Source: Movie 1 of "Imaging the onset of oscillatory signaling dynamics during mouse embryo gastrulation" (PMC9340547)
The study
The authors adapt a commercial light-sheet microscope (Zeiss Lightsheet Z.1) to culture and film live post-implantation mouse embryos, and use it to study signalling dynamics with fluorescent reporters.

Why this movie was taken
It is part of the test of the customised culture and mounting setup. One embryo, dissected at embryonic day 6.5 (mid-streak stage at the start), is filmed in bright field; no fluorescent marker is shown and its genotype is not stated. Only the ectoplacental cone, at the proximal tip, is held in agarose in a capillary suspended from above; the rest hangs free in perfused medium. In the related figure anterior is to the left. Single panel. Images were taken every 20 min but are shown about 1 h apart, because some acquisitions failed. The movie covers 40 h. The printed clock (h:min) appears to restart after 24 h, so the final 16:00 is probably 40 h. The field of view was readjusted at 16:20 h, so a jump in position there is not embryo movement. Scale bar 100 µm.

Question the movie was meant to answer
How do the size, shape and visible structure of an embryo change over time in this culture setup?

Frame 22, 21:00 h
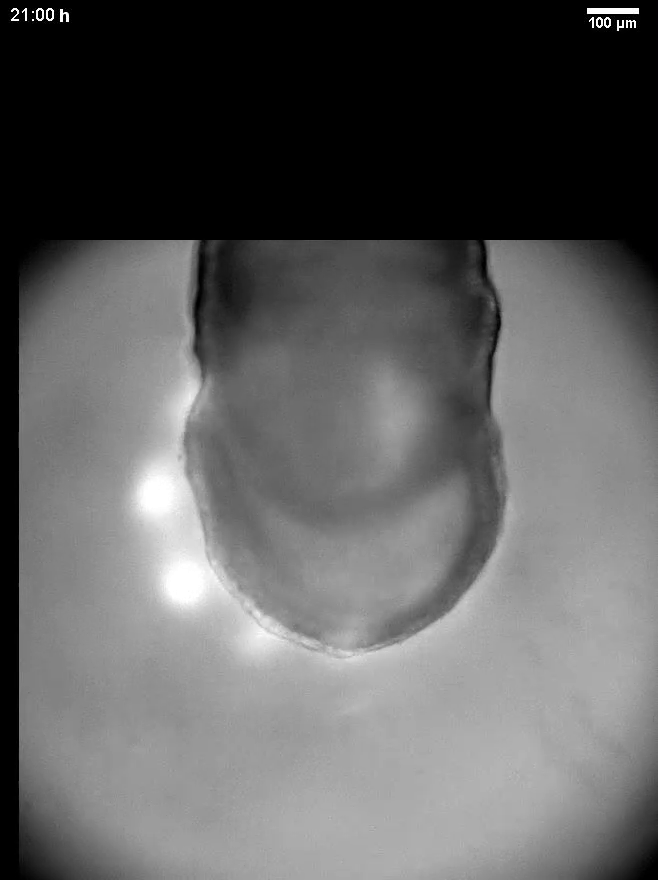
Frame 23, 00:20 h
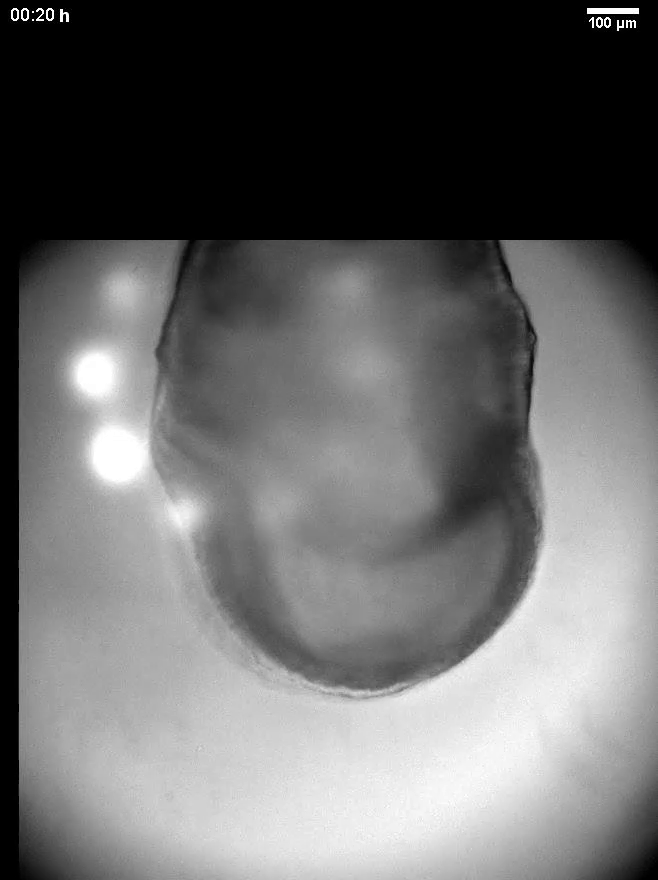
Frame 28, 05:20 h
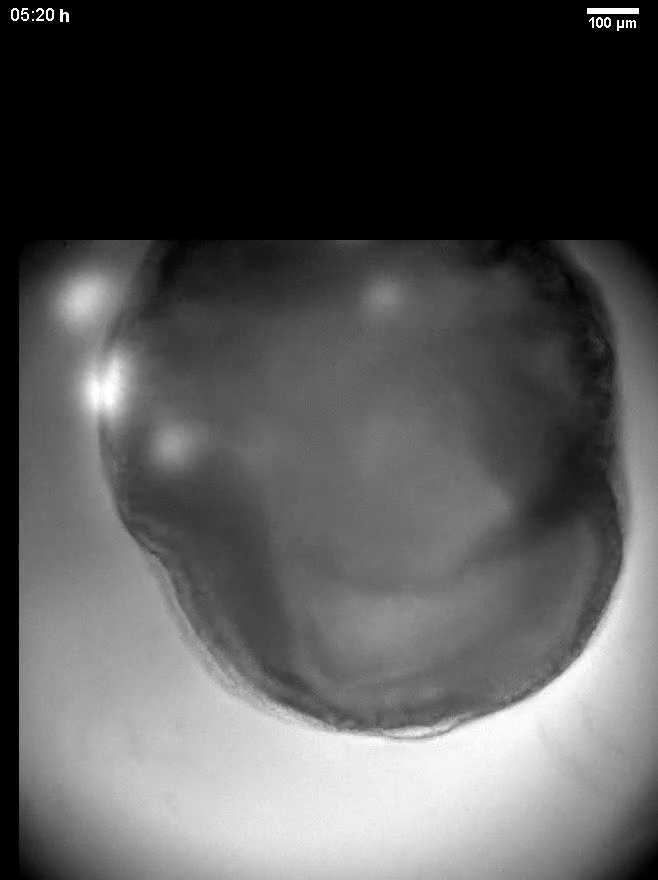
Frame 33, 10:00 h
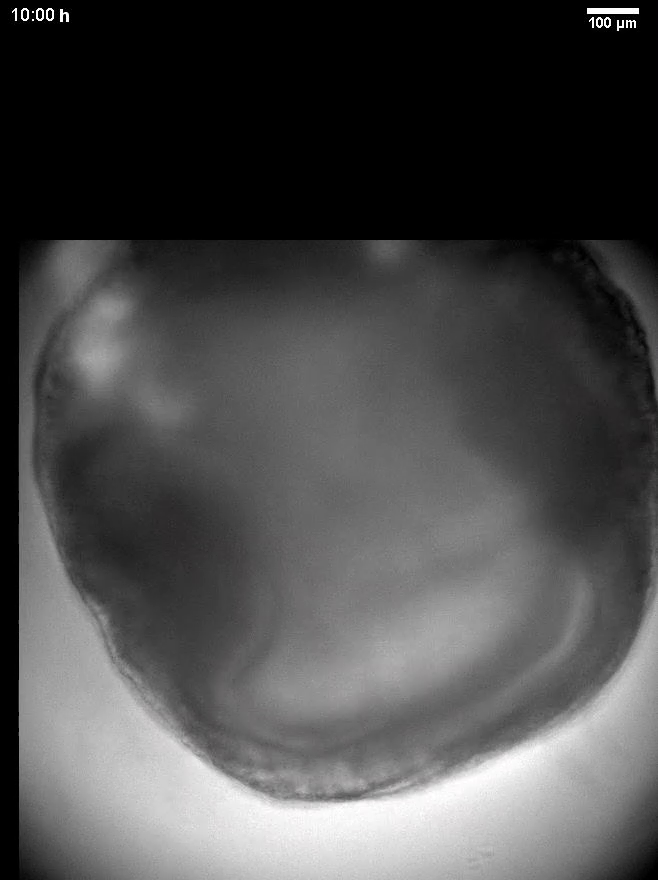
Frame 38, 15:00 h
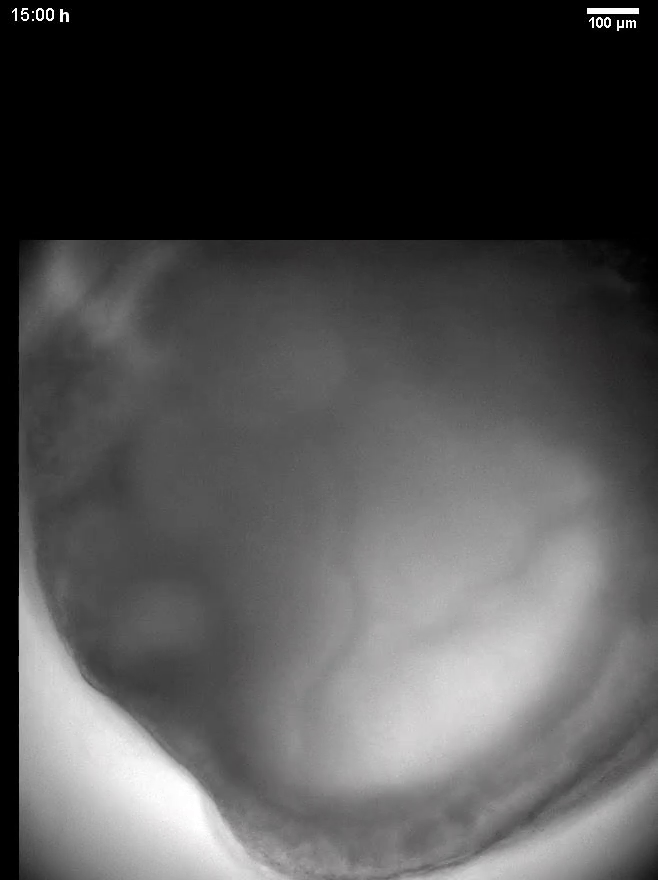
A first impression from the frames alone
The amnion changes from a distally bowed curve to a flat, tilted and finally kinked line while both cavities keep expanding. Seen: the partition bows deeply toward the distal tip at frames 22-25, is shallow at 27, nearly flat at 28-29, tilted at 30-31, and irregular or kinked at 32-38. The whole embryo widens through most of this. A membrane bowed into the amniotic cavity fits exocoelomic pressure exceeding amniotic pressure; flattening and wrinkling would fit a shift in that balance, or amnion area growing faster than its rim. Inference: the two cavities may inflate in sequence, exocoelom first and amniotic cavity later. That would also explain why the amniotic cavity kept its depth early and deepened late. Rotation bringing an oblique rim into view is the main alternative.

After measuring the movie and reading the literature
The amnion looks flatter as the embryo grows
In one cultured mouse embryo seen from the side, the line that is probably the amnion becomes less curved as the embryo doubles in width, mostly because everything gets bigger, with a short extra flattening at about 31-34 hours whose cause this movie cannot show.

What this movie cannot test comes first: it has no membrane marker, no depth information, one embryo and one view, so neither cavity volumes nor pressures can be measured, and no cause is shown.

The early mouse embryo is a cup closed by a thin sheet, the amnion, which separates the amniotic cavity from the exocoelom above it. A dark line running from the head folds to the allantois base is very probably this sheet (inference from anatomy; head fold and allantois are labelled in Fig. 1D).

The first reader described a deep bow becoming flat, tilted and kinked. Measurement supports part of that. Curvature falls from about 8 per mm at 16-19 h to about 4 at 25-28 h, 2 at 31-32 h and near zero at 33-34 h, and a second method with free ends agrees up to that point. The timing differs from the first account: frame 27 is still deeply bowed and frames 28-29 are not flat. After frame 33 the two methods disagree and some curvature returns. The tilt is mostly that of the whole distal embryo. A kink is measurable only in frames 37-38, where the line is faint.

Much of the flattening is simply size. The embryo widens from 504 to 1019 µm between frames 19 and 33, and once curvature is corrected for width there is no lasting fall until frame 29. Only frames 30-33, four frames over about three hours, are flatter than growth predicts, and this partly reverses in 34-35.

I had favoured widening of the rim as the full explanation. The added test went against that: during the main widening the sag did not shrink (71 µm at frame 19, 103 µm at frame 27), yet it fell to 14 µm by frame 33 with little further widening. Growth and the published stretching of the amnion into a saddle at E7.5-8.0 remain the best single account, at about one in two. A change of projection or focus is the main rival; a second faint band near the line and the brief, reversing course fit it.

The pressure idea has one supporting fact: the distance from line to outer surface rises after about 32 h. But that distance includes the body wall, and it keeps rising in 34-35 while curvature returns. It stays possible and unproved.

The three other movies opened do not show the sheet. The paper prints stills of this change without mentioning the amnion.

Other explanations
(1) Changed pose or focus, or overlapping parts of a curved sheet, about 32%. FOR: single-plane transmitted light; a second faint band joins the line in 23-25; lighting changes across the 22-23 gap; extra flattening is short and partly reverses in 34-35, and the two tracing methods disagree after 33, as a changing projection or faint line would give; true ends become hidden. AGAINST: head fold stays left and allantois right, so no large turn; the 27-33 fall is in consecutive frames without a field move.
(2) Shift of pressure between cavities, amniotic cavity filling late, about 15%. FOR: line-to-surface depth is 256-277 µm until 25 and 333-383 µm in 32-35, as sag is lost; the loss in 30-33 exceeds what growth predicts. AGAINST: depth includes growing wall and somites and is one projection; depth and curvature are only moderately anticorrelated over 19-33 (rho -0.58) and not over 19-27 (+0.29); curvature partly returns in 34-35 while depth goes on rising (369-383 µm), against the simple version.
(3) Slack sheet outgrowing its rim, about 3%. FOR: irregular line in 37-38. AGAINST: frames 32-36 are no rougher than frame 29; low contrast in 37-38.

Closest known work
Nearest: PMC9574641 (opened): at E7.5-8.0 the amnion stretches, especially sideways, into a saddle; at the earlier bud stage exocoelomic and amniotic turgor are said to increase. Same: tissue, stage, reshaping. Left as new: a live curvature time course in one embryo, and the brief flattening at 31-34 h beyond growth, if it is not optical.
PMC3163621 (opened): amnion and exocoelom formation in fixed embryos, and mutants with undersized amnion or amniotic pressure deficit. Differs: earlier process, no curvature over time.
PMC5887010 (opened): microCT showing the three cavities; passages read give no amnion curvature.

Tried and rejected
First trace jumped to the outer wall in frame 20 and depended on end choice; ends were then restricted and jittered and a free-end method added. Detection of the cavity floor was erratic (87-337 µm) and is not used. A column-wise distal-tip search caught background in frames 19-21. Pure rim widening as the cause of all flattening was tested and failed for frames 30-33. Movie 2's internal dome views are thick projections probably dominated by head folds; Movies 4 and 11 show no amnion profile. Literature searches for amnion pressure or buckling in mouse found no direct test.

